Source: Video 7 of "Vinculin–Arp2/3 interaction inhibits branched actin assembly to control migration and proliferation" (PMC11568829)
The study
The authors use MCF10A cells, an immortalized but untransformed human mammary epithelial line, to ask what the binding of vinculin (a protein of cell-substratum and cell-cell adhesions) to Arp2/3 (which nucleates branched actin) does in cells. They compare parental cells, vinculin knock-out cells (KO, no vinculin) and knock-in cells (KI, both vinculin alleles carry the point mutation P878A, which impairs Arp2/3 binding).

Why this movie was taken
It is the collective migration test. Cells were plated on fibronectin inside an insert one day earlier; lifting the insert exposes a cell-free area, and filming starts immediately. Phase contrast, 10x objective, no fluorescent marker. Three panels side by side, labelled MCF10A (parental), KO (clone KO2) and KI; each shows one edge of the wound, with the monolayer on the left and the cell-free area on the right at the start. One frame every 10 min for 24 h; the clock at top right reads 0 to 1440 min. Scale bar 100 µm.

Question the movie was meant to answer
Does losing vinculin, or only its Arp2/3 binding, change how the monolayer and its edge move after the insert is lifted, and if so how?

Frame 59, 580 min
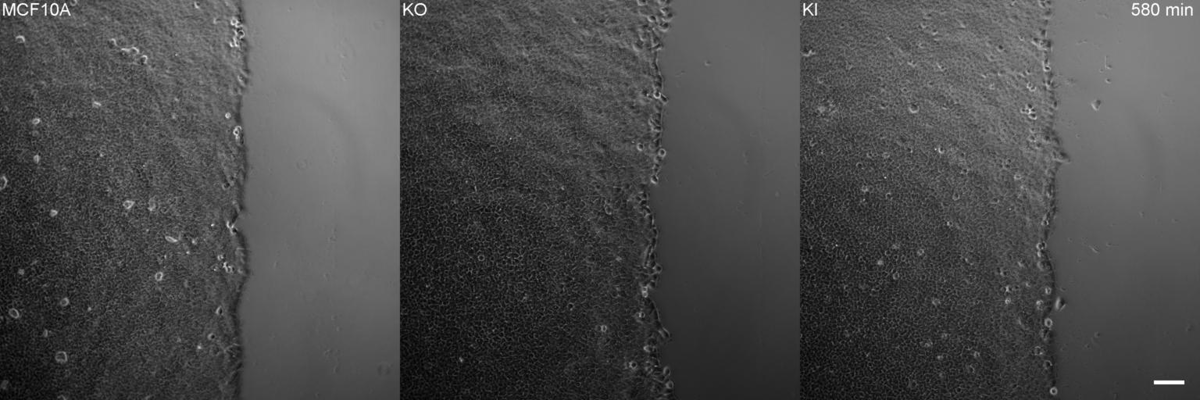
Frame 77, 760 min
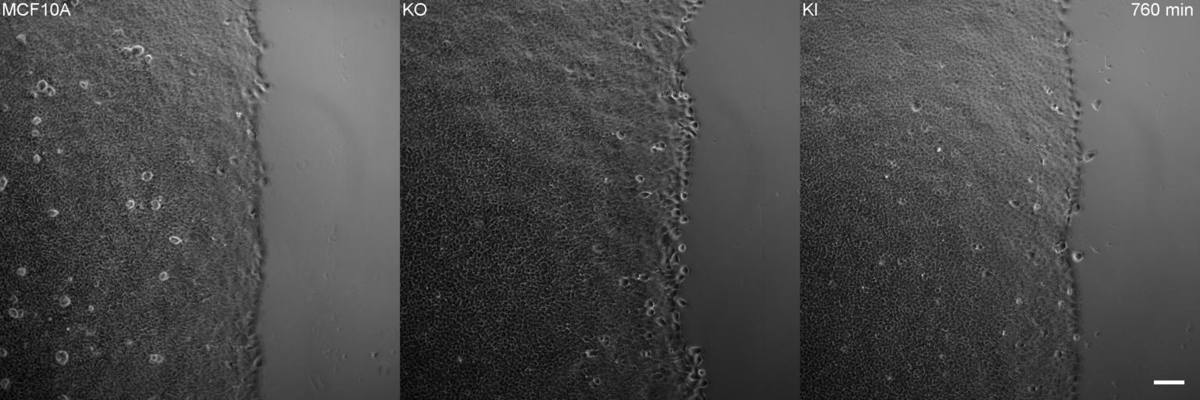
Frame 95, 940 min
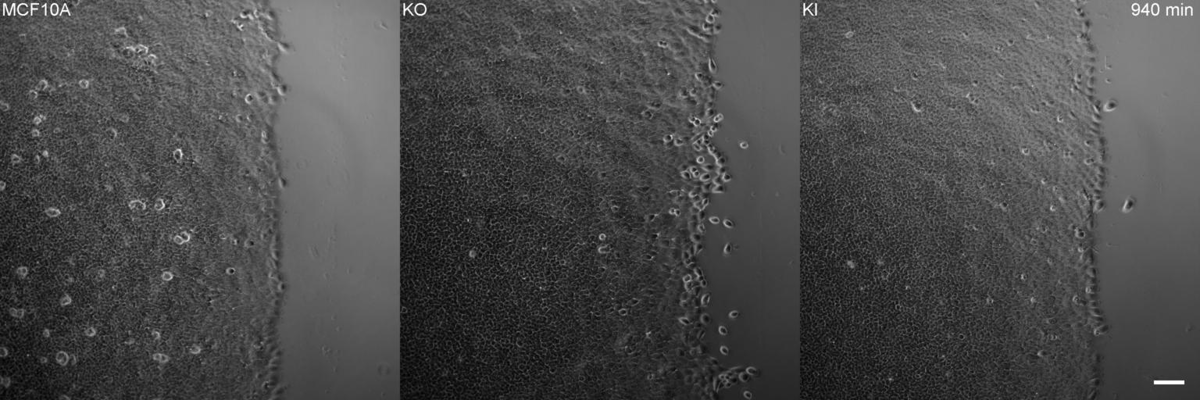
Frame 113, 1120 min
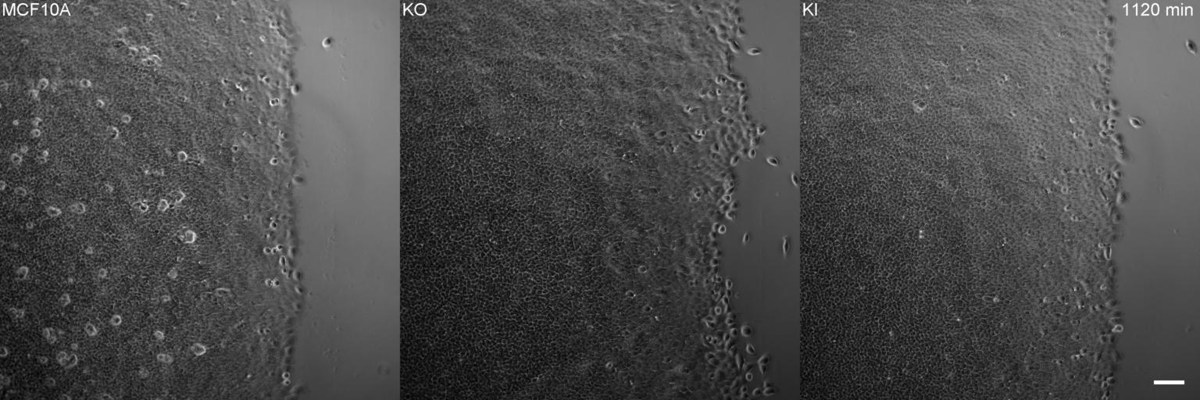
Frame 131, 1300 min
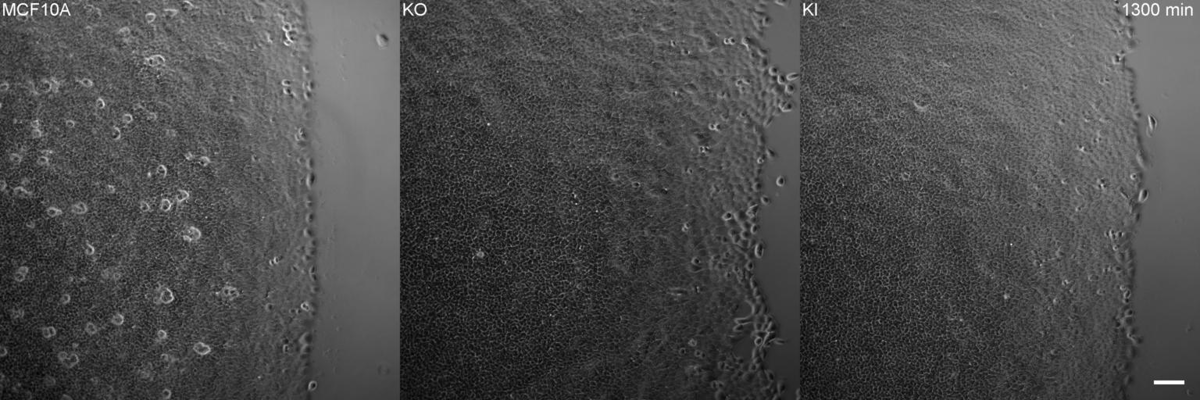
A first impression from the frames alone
Individual rings have a life cycle: small loop, enlarged lobed ring, then granular or rosette-like remnant. Frames: one body is a narrow loop at about 530-690 min, widens and becomes lobed by 860-940 min, is a large open ring at about 1020-1190 min, then becomes granular and smaller by 1390-1440 min. A second, nearer the front, starts as an elongated feature at about 1060-1120 min and becomes a rosette of refractile pieces with short radial features from about 1230 min. Inference: this sequence suggests growth and then collapse or fragmentation, as in a blister that bursts, an engulfed or extruded cell group that dies, or a mound that recruits neighbours. A static extruded cell would not be expected to grow.

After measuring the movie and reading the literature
Some rings in the cell sheet swell, then shrink
In one film of a normal mammary cell sheet, round bodies several cells wide often swell over hours and fewer than half of the larger ones later shrink, though the first reader's main example was really two neighbouring bodies, one following the other.

The reader described rings behind the parental wound front that pass from small loop to lobed ring to granular remnant, as one object growing and collapsing. Neither named example fits. In the first, a lens-shaped loop rounds up by frame 85, a second loop opens against its flank, and the first shrinks while the second becomes the big ring. The second example assembles into a multi-part rosette and does not collapse by the end.

The wider claim survives in narrower form. A ring the reader did not name, at x 194-204, y 348, keeps one outline while its area rises from 156 to 1154 µm² in about six hours and then falls from 1147 to 567 µm² in 100 min. The second loop of the first example rises from 456 to 1218 µm² and falls to 98 µm². Across the parental interior, 34 of 59 measurable rims reach 300 µm²; 32 of these grew at least 1.5-fold, but only 14 both grew and ended at 0.6 of peak or less. That 14 includes the composite body, so it is an upper bound; two were followed by eye as single outlines through both phases. Others plateau, fade or remain large. A cruder radius measure gave weaker growth, 14 of 37.

In KO, 1 of 9 rims and in KI 0 of 14 reached that size, and none grew. Parental rings pasted into those panels were found 19-20 times of 20, so the difference is not a detection failure. It is still one field per genotype, and the parental mesh is less resolved, so focus or well could matter.

The stage is steady, the first ring drifts roughly with the sheet, sampled interiors are not bare substrate, and new rings are not concentrated beside old ones, which gives no support to recruitment.

What is seen is outline change. The cause is untested. Slow growth with faster loss, a lens that rounds up, and a width of several cells slightly favour a fluid-filled blister or lumen (about 40%). Extruded clusters that gather and die (about 35%) better explain the granular ends, the rosette and the rings that never deflate. Cell-in-cell structures (about 15%) fit the duration but not the size. A z-stack with membrane, caspase and fluid-phase markers would decide.

The source paper does not mention the rings in the passages read, and Fig 6, the figure of this experiment, plots only edge and velocity data. Domes in confluent MDCK sheets are the nearest known case opened; crowding extrusion takes minutes and entosis is single-cell in scale. This is an undecided, probably known kind of body seen in a new setting.

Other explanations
1. Extruded or extruding cells or clusters that collect, spread and die (about 35%). For: dense sheet, refractile debris, granular ends, B assembling from parts, a new body beside an old one in A. Against: one smooth outline in D growing to several cell areas; co-motion with the sheet; no excess of new rings near live rings (14 of 63 within 18 px, 23.2 expected; merging of tracks can bias this low).
2. Cell-in-cell structure or swollen vacuole (about 15%). For: inner lobes in D and A; hours-long published entosis stages; round bodies by eye in V5 cells. Against: size of several cells; in published entosis the inner cell shrinks.
3. Neighbours overlapping or coming into focus (the reader's refutation). True for body A, and possibly for other tracks among the 14. Not a full account: D, C2 and loop 2 each enlarge as one outline while neighbours do not change together.
4. Detection or focus difference between panels. Detection failure in KO/KI is unlikely. A real focus-height difference is not excluded: the parental mesh is less resolved (no autocorrelation trough), and pasted rings cannot reproduce different optics.
5. Noise or threshold effect (under 5%): growth survives the contour measure.
6. Holes in the sheet (under 5%): excluded by texture for the rings sampled.

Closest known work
Nearest opened paper: PMC10690596 (passages), MDCK domes. Same: fluid-filled spaces under a very confluent sheet, said to fluctuate slowly. Differs: MDCK, 95 µm patterned domes, stiffness rather than life cycle. Left as new: hours-long growth and, in some, shrinkage of bodies about 35-40 µm wide in one parental MCF10A sheet, nature unproven.
PMC12571905 (passages): live extrusion from crowded MDCK sheets, preceded by about 6.5 min of shrinkage and brightening; opposite size change, minutes.
PMC5624876 (passages): entosis stages of about 1, 7, 3, 3 and >24 h in adherent A431/MCF7; similar duration, single-cell scale.
PMC5505699 (passages): mitotic entosis in adherent 16HBE/MCF7; single-cell scale.
PMC4337653 (title and opening only): masses when extrusion signalling is lost; here the bodies are in the parental line.
Latorre et al. 2018 (PMC6520229) could not be opened. Ten searches returned no description of growing and shrinking rings in MCF10A monolayers; the search covers titles and abstracts only.

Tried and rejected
Single life cycle of body A: rejected, two bodies. Threshold-area growth (70 of 106 tracks): biased by the 20 px start; replaced by contours. Circular ridge radius: too coarse for lobed rings, and gave weaker support. Neighbour recruitment: no excess. Hole in the sheet: rejected. KI registration jump at f145 (-163 px): failed registration after a cell entered the strip. Cell size from the mesh: rough only. First population run with injection returned no output; rerun as checks. Untestable here: caspase, membrane and fluid-dye tests, z-position, replicate wells.

